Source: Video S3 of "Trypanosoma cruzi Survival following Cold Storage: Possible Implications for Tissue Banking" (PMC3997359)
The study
The authors keep T. cruzi, the parasite that causes Chagas disease, or mammalian cells infected with it, at room, refrigerator or freezer temperatures used in tissue banking, then place the samples on uninfected mammalian cells and examine the cultures by microscope.

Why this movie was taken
It belongs to the repeated freeze/thaw tests. Trypomastigotes (the extracellular form) were frozen at −80°C in RPMI-10 culture medium without cryoprotectant, thawed, washed and refrozen for four freeze/thaw cycles in total, one week apart, then cultured with HMEC-1 cells (human microvascular endothelial line, according to the caption; the parasite strain and time in culture are not given). It is a single unlabelled transmitted-light view of the live culture, with no fluorescent marker or stain; grey levels are optical contrast only. Magnification 200×, filmed at 15 frames per second, so 83 frames are about 5.5 s. No scale bar or clock.

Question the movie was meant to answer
What is the state of the parasites and the host-cell culture after this freeze/thaw treatment?

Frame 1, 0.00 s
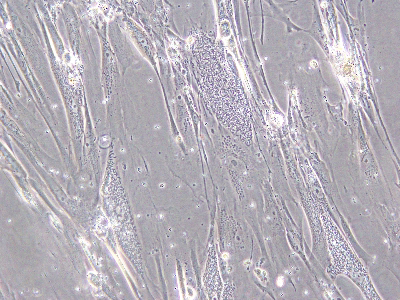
*Trypanosoma cruzi* must get inside a host cell to multiply, so this culture tests whether any trypomastigotes survived four freezes without cryoprotectant, when ice crystals and osmotic stress should rupture most of them. From other work, a trypomastigote enters through a vacuole that fuses with lysosomes, escapes into the cytosol, becomes a round amastigote and divides for several days. Its progeny then regrow flagella, begin to swim and burst the cell.

Here the host cells are mostly attached and spread as long spindles, less cobblestone-like than typical endothelium, with some rounded, refractile cells and debris that suggest local damage or death. Several cells appear heavily parasitized: the large central one is packed nearly edge to edge with small, similar-sized, short curved bodies, and others are filled in the same way. Such packing is hard to explain by ordinary granules or by dead parasites stuck to the surface, and probably reflects multiplication after invasion by at least a few survivors. Sparser granules flanking a pale nucleus in a neighbouring cell could be an earlier infection or simply organelles.

The packed cells still hold their outlines, so they have not visibly burst. A still cannot show whether their contents are motile, which would point to late-stage, flagellated parasites; the following frames can test that.

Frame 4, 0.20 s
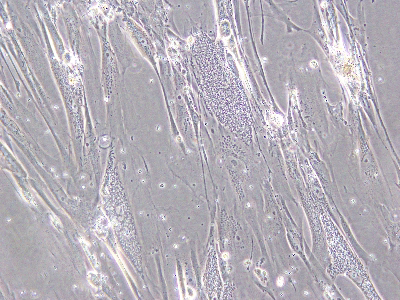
The packed parasites and many free bodies now look alive. In the large central cell, and in the packed spindle and the packed triangular cell across the open gap, the fine pattern has rearranged by 0.20 s, while host outlines and a neighbour's granules hold still. Almost all of that change falls between 0.13 and 0.20 s; the two steps before it are small, so the recording probably skips there and the jump should not be read as parasite speed.

In the medium, small bodies change form at every frame: one in the open gap goes from a comma to a V and then to a bright ringed spot, staying almost in place, while dark grains beside it do not change. Drifting debris would not bend and flip like this on the spot. These are probably trypomastigotes writhing as their flagella beat. No host cell ruptures here, so any free parasites came from earlier release or the original inoculum.

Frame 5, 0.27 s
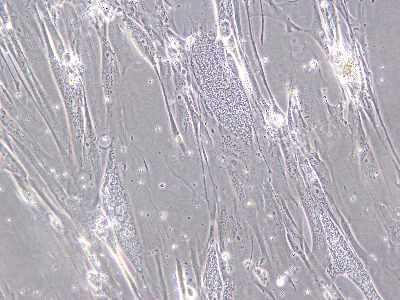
The packed parasites shift only slightly in one frame interval (0.07 s): most of the pattern in the large central cell can still be recognised, and only small parts of it move or change brightness. The crowd is therefore moving slowly and locally, as expected for bodies pressed together inside an intact host.

Free bodies behave differently. Beside the neighbouring cell's pale nucleus, and across the open gap, they change between bright, dark and curved forms within this single frame. In the insect-stage parasite, flagella beat about 10-15 times a second (PMC4636178), so one frame interval can span about a whole beat, which fits a complete change of posture. By contrast, the short flagellum of amastigotes beats about 0.7 times a second (PMC10128032), far too slowly to explain the free bodies, though it could add to the slower stirring inside hosts. The sparse granules around the pale nucleus keep their arrangement, and no host cell bursts.

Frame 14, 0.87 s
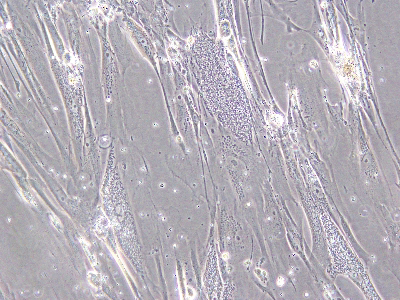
The packed parasites in the large central cell rearrange gradually over 0.6 s: about half of the pattern is still recognisable by 0.87 s in the middle of the cell, and almost none in its tapering lower end. The packed spindle and triangular cells change in a similar way, while host edges hold position and no outflow appears. Neighbouring parts do not move together, so this looks like many bodies moving independently rather than host-driven flow. Brownian jiggling in a fluid, damaged cytoplasm remains possible, but the fine granules in the neighbouring cell should jiggle at least as much and stay put.

In the medium, free bodies keep changing form at every frame, alternating between bright spots, dark-centred rings and short curves, each near its own place, while a dark grain among them stays fixed. These are probably beating trypomastigotes. Their lack of long paths is not evidence against that: in other cultures, trypomastigotes near mammalian cells tend to stay in restricted areas (PMC7522242).

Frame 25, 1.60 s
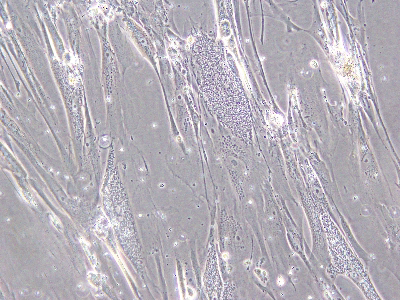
The parasites in at least three hosts are active together. By 1.60 s about half of the pattern in the large central cell has been replaced, and the packed triangular cell across the open gap and the packed spindle have changed nearly as much, while the sparse granules around the neighbouring pale nucleus hardly change. A fourth packed cell near the edge of the field changes much less, so infections may be at different stages or packed to different degrees. No host spills parasites; if these are trypomastigotes ready to leave, their movement has not breached the membrane.

In the medium, bodies wander about fixed positions and keep changing posture. Beside the pale nucleus, one out-of-focus body turns from a round spot to a slanted streak and then to a short bar within a few frames, while the granules under it stay still. Steps and turns this fast exceed what diffusion should give, so the body's own flagellum probably drives it.

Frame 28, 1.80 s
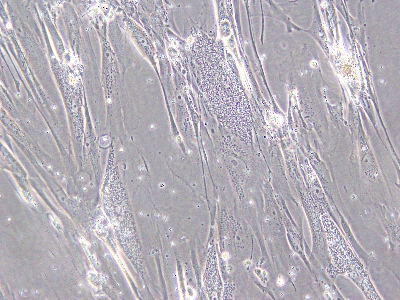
The infected culture stays in the same state: the packed parasites keep shifting slowly inside intact hosts. Over 0.2 s most of the pattern in the large central cell is still recognisable, with small local changes throughout and no movement as a mass, and no parasites spill out.

The clearest change is outside that cell. On the edge of a thin cell process below the bright, damaged-looking clump, a hooked strand flattens into a bright bar within 0.07 s and then fades to a small spot, while the curved edge beneath it and the beaded process beside it stay put. A blurred ring appears around the bar, which places part of this body above or below the focal plane. This fits a motile parasite flexing over the process, either attached or hovering there, better than any change in the host cell.

Other free bodies also keep changing form near fixed positions, while the sparse granules around host nuclei keep their arrangement.

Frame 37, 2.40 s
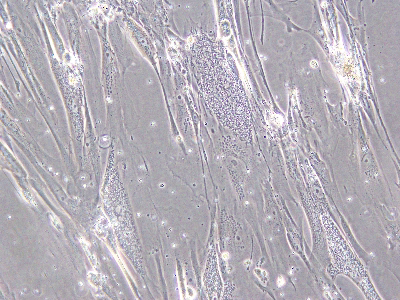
The packed parasites keep moving inside intact hosts. Over 0.6 s roughly half of the pattern in the large central cell is replaced, as expected when many bodies tilt and shift independently, and the packed triangular and spindle cells change almost as much. The packs neither stream nor spill.

In the medium, bright bodies flicker between spots, rings and short bars at nearly every frame while wandering by less than about a body width. Small dark grains among them stay fixed and unchanged, which rules out vibration and shows that the changing bodies move by themselves. Their short range does not argue against trypomastigotes: in other work their mean speed is about 8 µm/s, with confined movement near mammalian cells (PMC7522242). That would carry one only about 5 µm in this interval, even along a straight path. These are probably trypomastigotes beating almost on the spot. No host cell ruptures, and the sparse granules beside the pale nucleus keep their arrangement.

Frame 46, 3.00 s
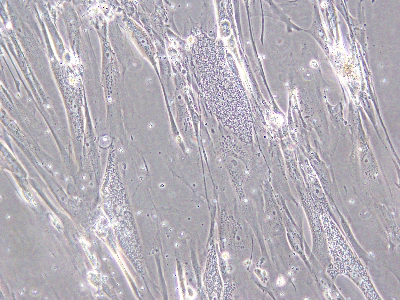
The parasites in the large central cell are still active and confined: about half of their pattern changes again by 3.00 s, while the cell's edge stays put and nothing streams out. The intact outline does not place the cell relative to release, because in other work the host membrane stays sealed until a sudden rupture, even around highly motile trypomastigotes (PMC8262949).

On the thin process below the damaged clump, the curved edge itself is steady, but a small body on it keeps changing. It is a bright tip on the edge until about 2.7 s, drops below it at 2.80 s, forms a bright hook along it at 2.87 s and lies below it again by 3.00 s. Such repeated bending at one place fits an attached or lingering motile parasite. Two bodies beside the sparsely granular cell also stay near their places while their brightness and outline flicker. Granules around the pale nucleus keep their arrangement.

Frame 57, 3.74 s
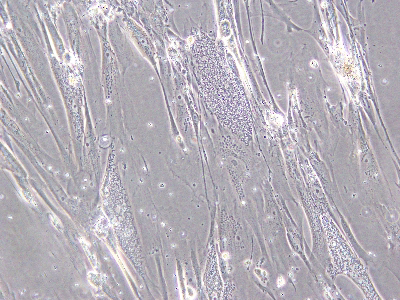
The parasites filling the large central cell keep moving in confinement. About half of their pattern has changed by 3.74 s, and nearly all of it in the cell's lower tip, while its outline and the neighbouring spindle cells hold still and no outflow appears. The packed triangular and spindle cells change to a similar degree.

In the medium, a body over the thin layer beside the open gap gives one of the best views of a free parasite. It goes from a bright spot to a dark slanting stroke, a ring, a pair of dark dots and a single dark centre within 0.7 s, while its position wanders by about its own width. A dark rod and a small grain close to it stay fixed and unchanged. Stirring from outside would not fold one body repeatedly and spare its neighbours, so this is probably a trypomastigote coiling and uncoiling as its flagellum beats, without making headway.

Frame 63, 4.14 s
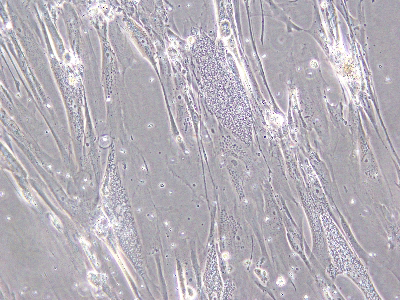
The packed parasites remain active and confined. Through 4.14 s the pattern in the large central cell changes further but gradually, with about two thirds still recognisable after 0.4 s, and the packed triangular and spindle cells keep pace. The host's edge and lower tip hold position and no parasites leave.

Outside, the free body over the thin layer beside the packed spindle continues to writhe. It passes from a dark centre to a dark crescent, two dark dots at 3.94 s and a compact bright spot at 4.14 s, shifting by about its own width and partly back again. A second body farther along the layer, out of focus and ringed, switches between a round spot and a short bar almost without travelling. The rod and grain next to them do not change. Independent, rapid changes of posture in neighbours fit two parasites beating by themselves and argue against a shared current or nudging.

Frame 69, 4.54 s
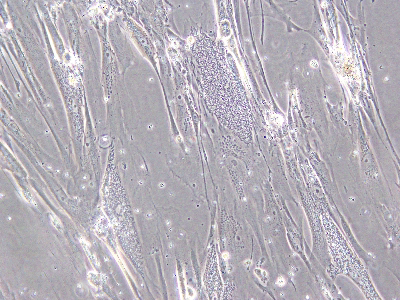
The parasites in the large central cell keep moving in confinement. Through 4.54 s their pattern drifts gradually away from its earlier arrangement, fastest along the tapering lower end, yet the host's edge stays in place and no parasites emerge. The sparse granules around the neighbouring pale nucleus keep their arrangement, so agitated, packed cells still contrast with quieter cytoplasm next to them.

The body over the thin layer beyond the damaged clump now shows its shape most clearly. It is a thin S at 4.20 s, a dark curve at 4.27 s, a tight S again at 4.34 s and a lengthened body with two dark lobes at 4.54 s, all while moving by about its own width. A slender cell thrown into waves, changing at every frame, is what a beating trypomastigote should look like at this magnification. This makes living free trypomastigotes probable, although the flagellum itself is not resolved.

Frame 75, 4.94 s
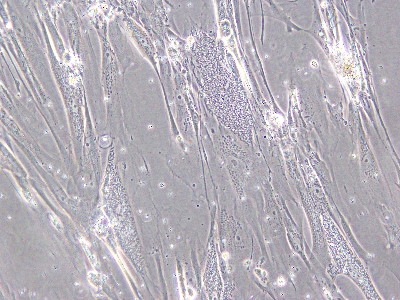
The packed parasites keep moving in confinement through 4.94 s. Their pattern in the large central cell changes step by step, with about two thirds still recognisable after 0.4 s; the host's edge and tapering lower end hold still, the pack does not travel as a mass and none spill out. The sparse granules around the neighbouring pale nucleus rearrange far less.

Outside, the slender body over the thin layer beyond the damaged clump goes on flexing: it is an arch at 4.60 s, a bright spot at 4.67 s, a small ring at 4.80 s and a dark stroke at 4.94 s, within about its own width. Farther along the layer, the ringed, out-of-focus body turns its short bar from one slant to another. The grain next to it stays fixed. Each moves in its own rhythm, which fits living parasites and not a current.

After nearly five seconds, two lines of evidence point to live parasites: active packed hosts and free bodies that writhe. No rupture is seen.

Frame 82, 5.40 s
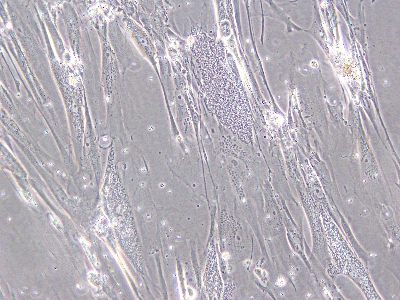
The packed parasites keep moving to the end of this interval. The pattern in the large central cell changes gradually through 5.40 s, but the host's edge and lower tip hold, the pack does not stream, and nothing spills out.

Around it, dozens of free bodies still writhe near their own places. The one over the thin layer beyond the damaged clump alternates between dark strokes and bright spots, and near the sparsely granular cell another goes from a faint blur to a bright spot with a dark centre and then to a thin, dark wavy line by 5.40 s. Fixed grains beside them do not change. None makes a long swimming run in these few seconds.

Altogether, the culture looks productively infected, with probable trypomastigotes both inside hosts and free in the medium. If the inoculum was only the treated parasites, some survived four freeze/thaw cycles, invaded and multiplied. The movie cannot say how many survived, and without a stain, flagella and the exact stage remain inferred.

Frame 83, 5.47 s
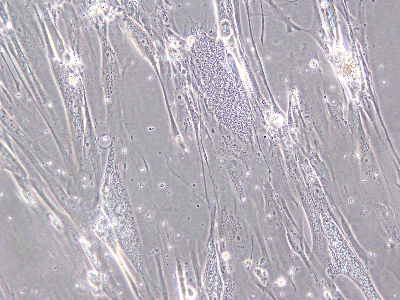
The packed parasites change only slightly in this last 0.07 s: nearly all of the pattern in the large central cell is still recognisable, its edge and lower tip stay put and none emerge.

Outside, free bodies change completely in the same step. Two of them, one over the thin layer near the larger damaged clump and one beside the sparsely granular cell, are thin and dark at 5.40 s and bright spots at 5.47 s, with almost no travel, while fixed dark grains are unchanged. A slender parasite seen side-on and then end-on or coiled would look like this, and at this speed a beating flagellum is the likely cause.

The difference in pace between the slow packs and the fast free bodies fits parasites held back by crowding, or less mature forms inside the hosts. No host ruptures, so the active packed cells and the writhing free bodies together are the evidence that infectious parasites survived, provided the treated inoculum was the only source.

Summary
*T. cruzi* multiplies only inside host cells. From other work, amastigotes divide in the cytosol for days, then lengthen, regrow flagella and burst the cell, so parasites packed into a host are a late sign that some invaded. At 0.00 s the large central cell and several others are filled with small, similar bodies, while neighbouring spindle cells carry sparser granules around visible nuclei. The pattern in the central cell changes gradually: it is almost the same from one frame to the next, but about half is replaced within 0.6-0.7 s, without moving as a mass, while the host's outline and a neighbour's granules hold still. The packed triangular and spindle cells change nearly as much; a fourth changes less. A larger jump between 0.13 and 0.20 s probably reflects a skip in the recording. In the medium, dozens of free bodies change form at nearly every frame (comma, ring, thin S; clearest at 4.20-4.34 s) while staying near one place, beside grains that do not change. These are probably trypomastigotes beating on the spot. None made a long swimming run, and no host ruptured.

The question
Largely answered, for this one field. The culture appears attached and productively infected, with some local damage (refractile clumps, 0.00 s). Parasites inside at least three hosts are probably alive, shown by changing patterns against steady outlines (0.27-0.87, 0.87-1.60, 3.00-3.74 s). Living free parasites, probably trypomastigotes, are shown by bodies that bend and flip on the spot (0.00-0.20, 3.00-3.74, 4.14-4.54, 5.40-5.47 s); in the study's higher-magnification movie of refrigerated parasites, slender trypomastigotes writhe in place in the same way. If the treated parasites were the only source, some survived four freeze/thaw cycles, remained infectious and multiplied. The movie cannot give the surviving fraction, has no untreated or uninfected control, and does not resolve flagella.

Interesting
1. Parasite load differs sharply between adjacent hosts. A few invasions followed by local multiplication could cause this, as could unequal host susceptibility. I am confident of the unevenness, not the cause. Time-lapse after infection with mixed, differently labelled parasites would show whether each packed cell has one founder.

2. Packed parasites move far more slowly than free ones. Crowding may hold trypomastigotes back, or many may still be amastigotes or intermediate forms, whose short flagella beat only about 0.7 times a second (PMC10128032); Brownian motion in a damaged cell is a further possibility. I am confident of the difference, not the cause. Stage and flagellar labels, with filming until rupture, would test this, since in other work hosts with highly motile parasites rupture suddenly (PMC8262949).

3. Free bodies writhe but hardly travel. They could be attached, weakened by freezing, or behaving normally, because trypomastigotes near mammalian cells tend to stay in restricted areas (PMC7522242). I am fairly confident that they move by themselves, unsure why they stay. Longer tracking beside unfrozen parasites on the same cells would separate these.

